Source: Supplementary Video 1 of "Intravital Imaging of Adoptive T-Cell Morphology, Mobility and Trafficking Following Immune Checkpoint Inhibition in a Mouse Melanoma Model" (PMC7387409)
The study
The authors image transferred T cells inside surgically exposed skin-flap tumours of living, anaesthetised C57BL/6 mice, with or without antibodies against the immune checkpoints PD-L1 and CTLA-4.

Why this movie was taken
It is the vehicle control, a mouse given T cells but no checkpoint antibody. B78ChOva-mCherry melanoma cells, which express ovalbumin, were injected under the skin on Day 0; 100,000 ovalbumin-specific OT-I CD8+ GFP+ T cells were injected intravenously on Day 10; imaging was on Day 21. Green: GFP+ T cells. Red: mCherry+ tumour cells. Cyan: second harmonic signal from collagen fibres, used to find the tumour periphery. One panel, two-photon microscopy. The methods give z-stacks to 100-120 µm depth in 5-6 µm steps, every 30 s for about 30 min per scan; the file has 36 frames with no printed clock or scale bar, so its exact time span is unsure.

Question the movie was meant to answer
Without checkpoint treatment, how do the transferred T cells move, if at all, relative to collagen and tumour cells, and does their shape change?

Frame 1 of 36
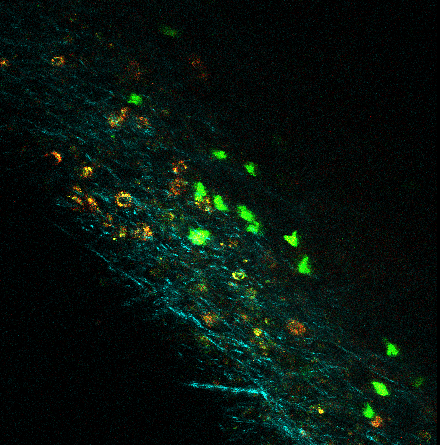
CD8+ OT-I T cells have, by Day 21, left the blood and lodged in the collagen-rich margin of a B78ChOva melanoma. Their receptor recognises an ovalbumin peptide on MHC class I. In other tumours, such T cells crawl by actin-driven protrusion at the front and myosin contraction at the rear, often along collagen, and slow or round up when antigen holds them at a target. PD-L1 and CTLA-4 can restrain T-cell activity; here both are left unblocked, so the movie probes baseline searching.

About fifteen GFP+ T cells are visible, most strung along one flank of the collagen band, where fibres are sparse, rather than among the thickest bundles on the opposite flank. Many are compact; several are wedge-shaped or slightly elongated, suggesting polarity, though a single frame cannot show migration. One larger, rounded GFP+ body within the matrix may be a spread cell or several overlapping.

mCherry signal marks scattered cells among the fibres, many with granular rims and dark centres, probably excluded nuclei. Some also emit in the GFP channel, so autofluorescent or debris-laden macrophages could be among them. A few T cells adjoin these cells, but proximity alone does not establish antigen recognition or killing.

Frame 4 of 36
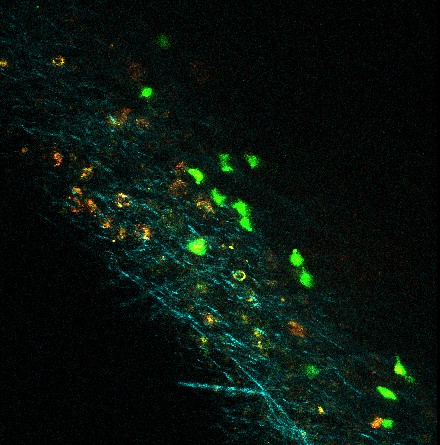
The T cells are already crawling without checkpoint blockade, and they keep changing shape. Neighbouring mCherry+ cells and the ring-shaped body hold almost still, so this is active migration rather than tissue drift. Several T cells advance about one body length, in opposite directions: one branches, elongates and leaves a granular mCherry+ cell, while others farther down the margin head the opposite way. Their paths run roughly along the margin where the T cells lie, but most cut steeply across the nearby fibres, so collagen does not dictate the axis of travel.

One T cell passes over or around an mCherry+ cell and emerges on its far side. If they touched, rather than merely overlapping in depth, the encounter did not cause lasting arrest. Another T cell becomes bent and two-lobed, and a wedge-shaped one turns rounder while moving, probably through cycles of actin protrusion and rear contraction.

The larger GFP+ body also moves, by about half its own width down through the matrix, and stays together, so one cell or a tight cluster remains possible.

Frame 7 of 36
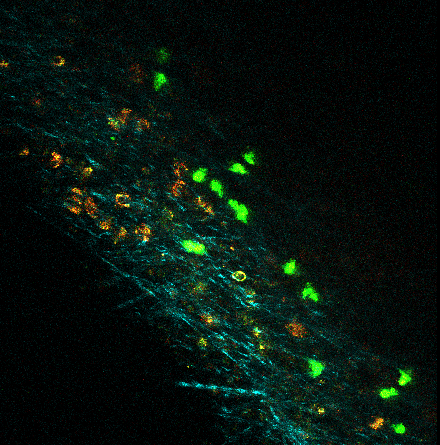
The T cells keep searching, but at very different paces. The cell beside an mCherry+ cell at the far end of the margin has moved about a body length clear, while that target stays put; any contact there was brief, without a lasting stop signal. Two neighbours farther up the margin, both heading down it, drift apart: the leading one pulls ahead and becomes forked, while the trailing one slows. A third crosses away from the matrix, so collagen alignment is not a strict rule. Others in the central group mostly change shape in place.

There, two adjoining GFP+ bodies first extend a blunt lobe, then draw out a thin tail and pull it in, ending as one compact mass. This fits protrusion at one end and actomyosin retraction at the other, though two cells may now overlap.

The large GFP+ body lengthens along the nearby fibres, so it is deformable, not a static clump. Far below it, a dim T cell brightens and grows in outline with little sideways travel, probably by moving through depth into the imaged volume.

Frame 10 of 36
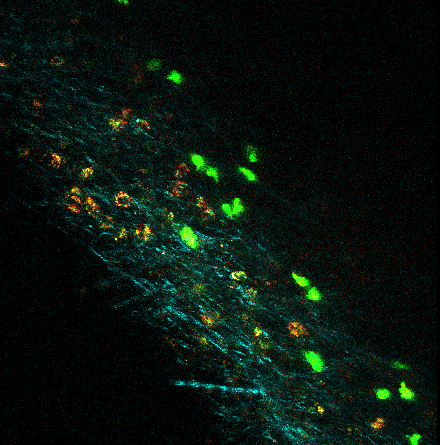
The T cells keep patrolling, and the margin carries two-way traffic: two T cells in the central group travel about a body length up the margin in file, while another farther down elongates and closes on the forked neighbour. That neighbour has meanwhile pulled in its arms and become compact, so their earlier separation was temporary. Opposed movement along one axis argues against a single strong chemokine gradient steering them all.

The two-lobed mass pinches at a narrow neck, then its lobes swing side by side. This favours two T cells crawling around each other over one cell repeatedly reshaping.

The large GFP+ body turns as a unit, its long axis now steeper than the nearby fibres. It is probably one large cell or a tight pair, and is not locked to the collagen.

The mCherry+ cells stay in place and show no sign of lysis, and the T cell that left one at the far end moves farther away.

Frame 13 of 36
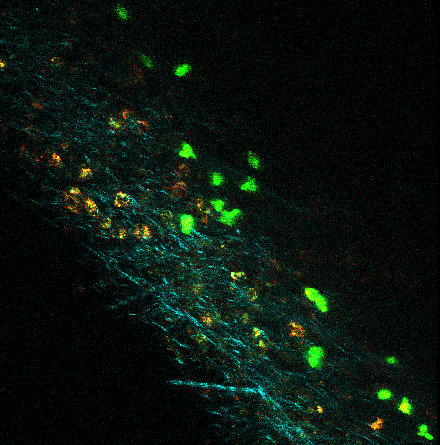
The two-lobed mass resolves into two T cells: the lobes part, the smaller one shifting toward stationary granular mCherry+ cells while its partner bends and broadens just behind. By the end of the interval they almost touch again, so this is loose jostling between two motile cells rather than a clean separation.

Travelling in file does not bind T cells together. The leader of the upper pair keeps heading up the margin, whereas its follower stretches, then stops, rounds up and slips slightly back. This suggests each cell sets its own polarity, with the leading edge collapsing before a new one forms. The pair farther down does the opposite: the follower outpaces the leader and presses against it while both advance down the margin, so their outlines merge.

The large GFP+ body in the central matrix now moves about half its length up through the matrix and shortens, while neighbouring mCherry+ cells hold still. It is therefore motile rather than trapped, whether one cell or a tight pair. On the outer side of the central group, an elongated T cell becomes broad and ragged-edged as it moves, probably exploring several protrusions before choosing a front.

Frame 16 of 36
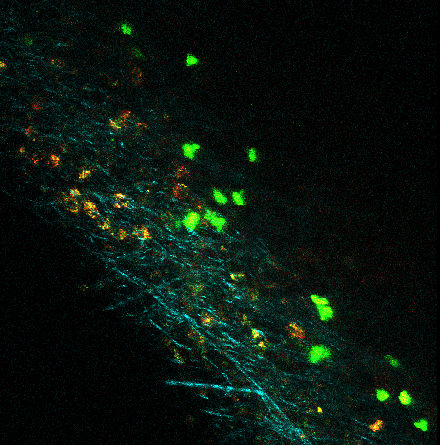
The T cells are reorienting as well as migrating: each can change course independently while the collagen and mCherry+ cells stay in place. In the central group, a rounded T cell, probably the follower that had stalled, re-elongates and crawls about a body length back down the margin, consistent with a new leading edge forming on its opposite side. A nearby T cell first sends out several branches, then pulls them in as it moves toward it, ending compact. A third T cell stays put but swaps its wedge shape for two lobes, so shape change need not produce travel.

The two jostling T cells press together beside granular mCherry+ cells until their outlines merge; overlap in depth remains possible. Farther down, a cleft reappears in the merged pair, favouring two cells pressed together. Two-way traffic persists: near the top, one T cell moves down while another heads up and away from the matrix. Deeper in the matrix, the ring-shaped body opens into an arc and dims with no T cell near it. A slow shift of tissue in depth explains this more simply than lysis, and no mCherry+ cell touched by a T cell visibly breaks up.

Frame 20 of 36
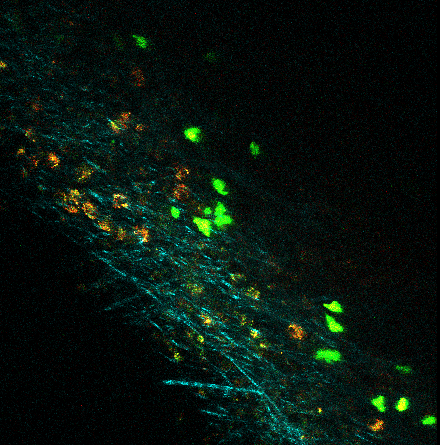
The T cells keep trading neighbours. In the central group, the outer of two adjacent T cells stretches, slides across the margin side of the other and continues up the margin, while the other moves down and presses against a third T cell. Their contact does not hold them together, which fits self-driven crawling rather than a stable cluster.

The third T cell has separated from a small GFP+ body that stays beside granular mCherry+ cells. This could be a detached trailing fragment, or the smaller of the two jostling T cells, now mostly outside the imaged depth. The large GFP+ body of the central matrix elongates, then moves about half its length down the margin as a wedge, reversing its earlier climb; never having split, it now looks like one polarised T cell. On its matrix side a new T cell brightens almost in place, probably rising into view.

The two-lobed T cell that earlier stayed in place turns compact and advances about a body length up the margin, so its shape change may have been repolarisation before travel. Farther down, the pressed pair opens a clear gap, confirming two cells. Just beyond them, a second large GFP+ body, the one that had brightened from depth early on, flattens. The ring's remnant fades while a granular neighbour sharpens, supporting a slow depth shift.

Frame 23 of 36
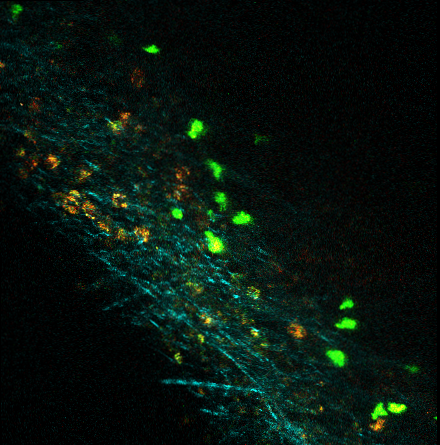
The T cells in the central group now disperse, so their contact was no lasting cluster. The large wedge-shaped T cell of the central matrix lengthens and crawls most of a body length down the margin, its broad end leading and a narrower rear trailing: the polarised form expected when actin pushes the front and myosin draws in the tail. The pressed pair separates as one cell moves outward, away from the matrix, while the other stays near the granular mCherry+ cells and becomes dimmer and ragged, probably slipping out of the imaged depth. The small GFP+ body beside it also fades, so a T cell leaving the volume remains as likely as a shed fragment.

Farther down the margin, the recently parted pair also steps outward, each by nearly a body length, while a nearby mCherry+ cell stays put. The second large GFP+ body follows by a smaller distance and turns from flattened to compact.

At the far end, a T cell extends and shifts until it abuts the mCherry+ cell that another T cell appeared to leave earlier. This is a new encounter, but that target is unchanged. The neighbouring T cell stretches toward the newcomer. Higher up, a rounded T cell becomes two-lobed almost in place, and a new one appears at the upper end of the matrix.

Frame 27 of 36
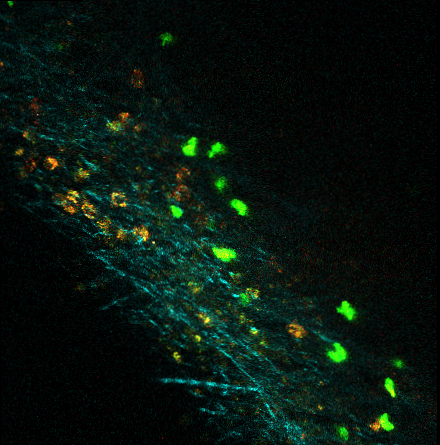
The T cells still treat one another as brief obstacles, not anchors. Two upper T cells approach from opposite directions along the margin, touch through a narrow protrusion, then part within a frame or so. At the far end, the newcomer slides around its mCherry+ cell to the outer side and stays adjacent, so this encounter outlasts the earlier ones. The target is partly covered but not visibly broken up, so neither recognition nor killing is shown. Its neighbour turns and crawls up the margin.

The large wedge-shaped T cell of the central matrix draws in its tail, advances about half a body length, then broadens across its former path, probably as its front reorients.

T cells also travel in depth, or the tissue does: the dim cell outside the central group vanishes, while another emerges beside a granular mCherry+ cell. Farther down, one of two neighbours fades as the other moves up into its place, leaving departure or overlap possible. The dimmed central T cell moves up the margin rather than disappearing, while the faint GFP+ body barely shows and shifts slightly the other way, making it less likely to be part of that cell.

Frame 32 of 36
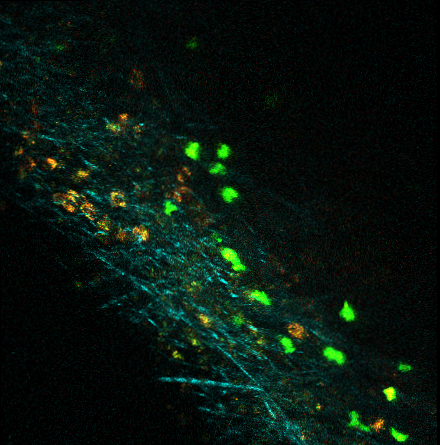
The T cells keep scanning targets serially. At the far end, the one that had lingered beside its mCherry+ cell now slides off and ends about a body length beyond, so that longer contact was not stable arrest either. The target persists, and a second T cell, which entered from the matrix side, crawls up and extends a thin arm toward it, probably an exploratory protrusion.

In the central group, the large T cell bends and first moves on down the margin with its bulk leading and a thin tail behind. Its bulk then shifts to the upper end, leaving a narrow end pointing down the margin, so its polarity may be reversing. The T cell beside the granular mCherry+ cell brightens over it, then elongates down the margin. That mCherry+ cell is no longer distinct, but overlying GFP may mask it, so this is not evidence of killing.

Higher up, two T cells stretch and then round up, one after climbing the margin. Another emerges within the matrix as the topmost one dims, consistent with continued movement through depth.

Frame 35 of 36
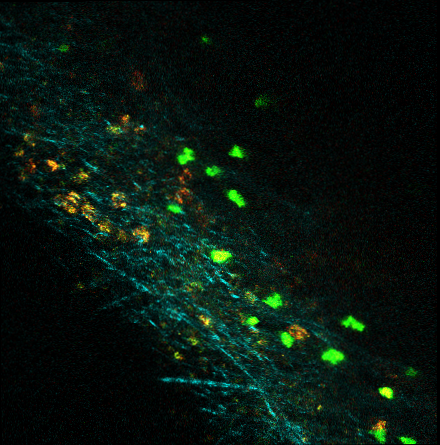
The T cells end much as they began, crawling independently and surveying targets without checkpoint blockade. In the central group, the T cell covering the granular mCherry+ cell moves about a body length down the margin and uncovers it, still present. Overlying GFP had therefore masked it, and no killing needs to be invoked. The T cell that had emerged within the matrix now comes to adjoin another granular mCherry+ cell, a new encounter whose outcome is open.

At the far end, the T cell that had reached out with a thin arm pulls its body along behind and comes to lie against the mCherry+ target, so the arm was a productive leading protrusion. The previous visitor continues away, making this a serial handover; whether antigen is recognised remains unknown.

The large central T cell draws in its narrow end and shifts about half a body length the opposite way, becoming compact. That end therefore behaved as a contracting rear or an abandoned probe, and the cell has reversed. Nearby, a dim T cell brightens as it shifts down the margin, probably entering the imaged depth.

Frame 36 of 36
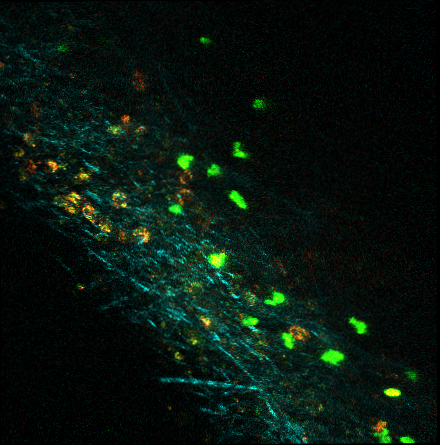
In this last interval the T cells reshape more than they travel, so crawling continues in short, unsynchronised steps. The T cell that had just uncovered the granular mCherry+ cell barely moves but becomes a rounded body with a short side arm toward that cell, either a new protrusion or a rear not yet drawn in. Another, outside the matrix, shifts slightly down the margin with its broad end leading and a narrow tail behind. Higher up, a branched T cell pulls in its lobes and rounds up, while its outer neighbour thins and bends.

At the far end, the latest visitor turns ragged and shifts slightly but still adjoins its intact mCherry+ target. The large T cell of the central matrix rounds up, while the second large GFP+ body farther down hardly changes; both are still in one piece.

Over the movie, unblocked PD-L1 and CTLA-4 did not prevent migration or shape change. Contacts were mostly brief, and no killing was visible; whether blockade alters this needs the treated mice.

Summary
Transferred OT-I CD8+ T cells patrol a collagen-rich tumour margin, probably by actin-driven protrusion and rear contraction. The file has no clock; at the stated 30 s interval it spans about 17.5 min, or up to 30 min if it covers a full scan. By frame 4 (about 1.5 min) the T cells crawl both ways along the margin while mCherry+ neighbours stay nearly still. Around frames 10–16 (4.5–7.5 min) they pair, part and reverse independently. Around frames 20–27 (9.5–13 min) the central group disperses after gathering, and some cells appear or fade, by crossing the imaged depth or because the tissue slowly shifts in depth. Around frames 32–36 (15.5–17.5 min) T cells successively visit one mCherry+ cell at the far end. No killing is visible.

Two large GFP+ bodies are present. One climbs through the central matrix until about frame 13, then crawls down the margin as a wedge to about frame 31 and turns back. The other brightens from depth at frames 3–7 much farther down and stays near there. Neither ever splits, so each is probably one large cell.

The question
Without checkpoint antibody, the T cells move and change shape. The typical cell shifts about half a body length in three frames, the fastest about one. They travel in both directions, mainly along the line of the margin; this line runs about 25° steeper than the fibres, and movement follows it better than the fibres themselves. Some cells cross away from the matrix (frames 7, 16, 23), so collagen gives at most a loose bias. Contacts with mCherry+ cells range from brief (frames 4–7) to several frames long (23–28), without demonstrated lasting arrest. T cells alternate between compact, wedge-shaped, elongated and branched forms (compare 1, 10, 20, 27 and 36).

The movie answers partly. Motility and shape change are clear; absolute speed, true contact in depth and antigen recognition are not, without a scale, clock or separate z-planes. In ovalbumin-expressing B16 tumours, OT-I cells were slow and confined, as were antigen-specific T cells in long contacts (PMC3120835); sustained contacts are not evident at this margin. One control movie cannot show what blockade changes.

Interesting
T cells concentrate along the sparse-fibre flank, while most granular mCherry+ cells lie within the matrix (frames 1, 20, 36). Dense collagen may restrict entry, as in human ovarian tumours, where fibre density and orientation control CD8 T-cell distribution and migration (PMC4600956), or chemokines may hold T cells at the edge. Still, the large central T cell travels well inside the matrix. Three-dimensional tracking against fibre density, with collagenase or chemokine-receptor blockade, could separate these.

Many mCherry+ cells are ring-like, granular, stationary and also emit in the GFP channel; similar cells appear in the treated tumours. They may be macrophages holding tumour debris rather than melanoma cells, which would change what the T-cell contacts mean. I am moderately confident; macrophage labelling and spectral imaging of tumours without GFP+ T cells would test it. One ring opens and fades around frames 8–20 with no T cell near it, a warning that depth shift can mimic cell loss.

One far-end mCherry+ cell receives repeated T-cell visits (frames 1–4, 22–28, 33–36). It could present antigen or simply lie on a favoured path; confidence in either is low. Calcium reporters in T cells, ovalbumin-negative tumours and comparison with randomised tracks would help.

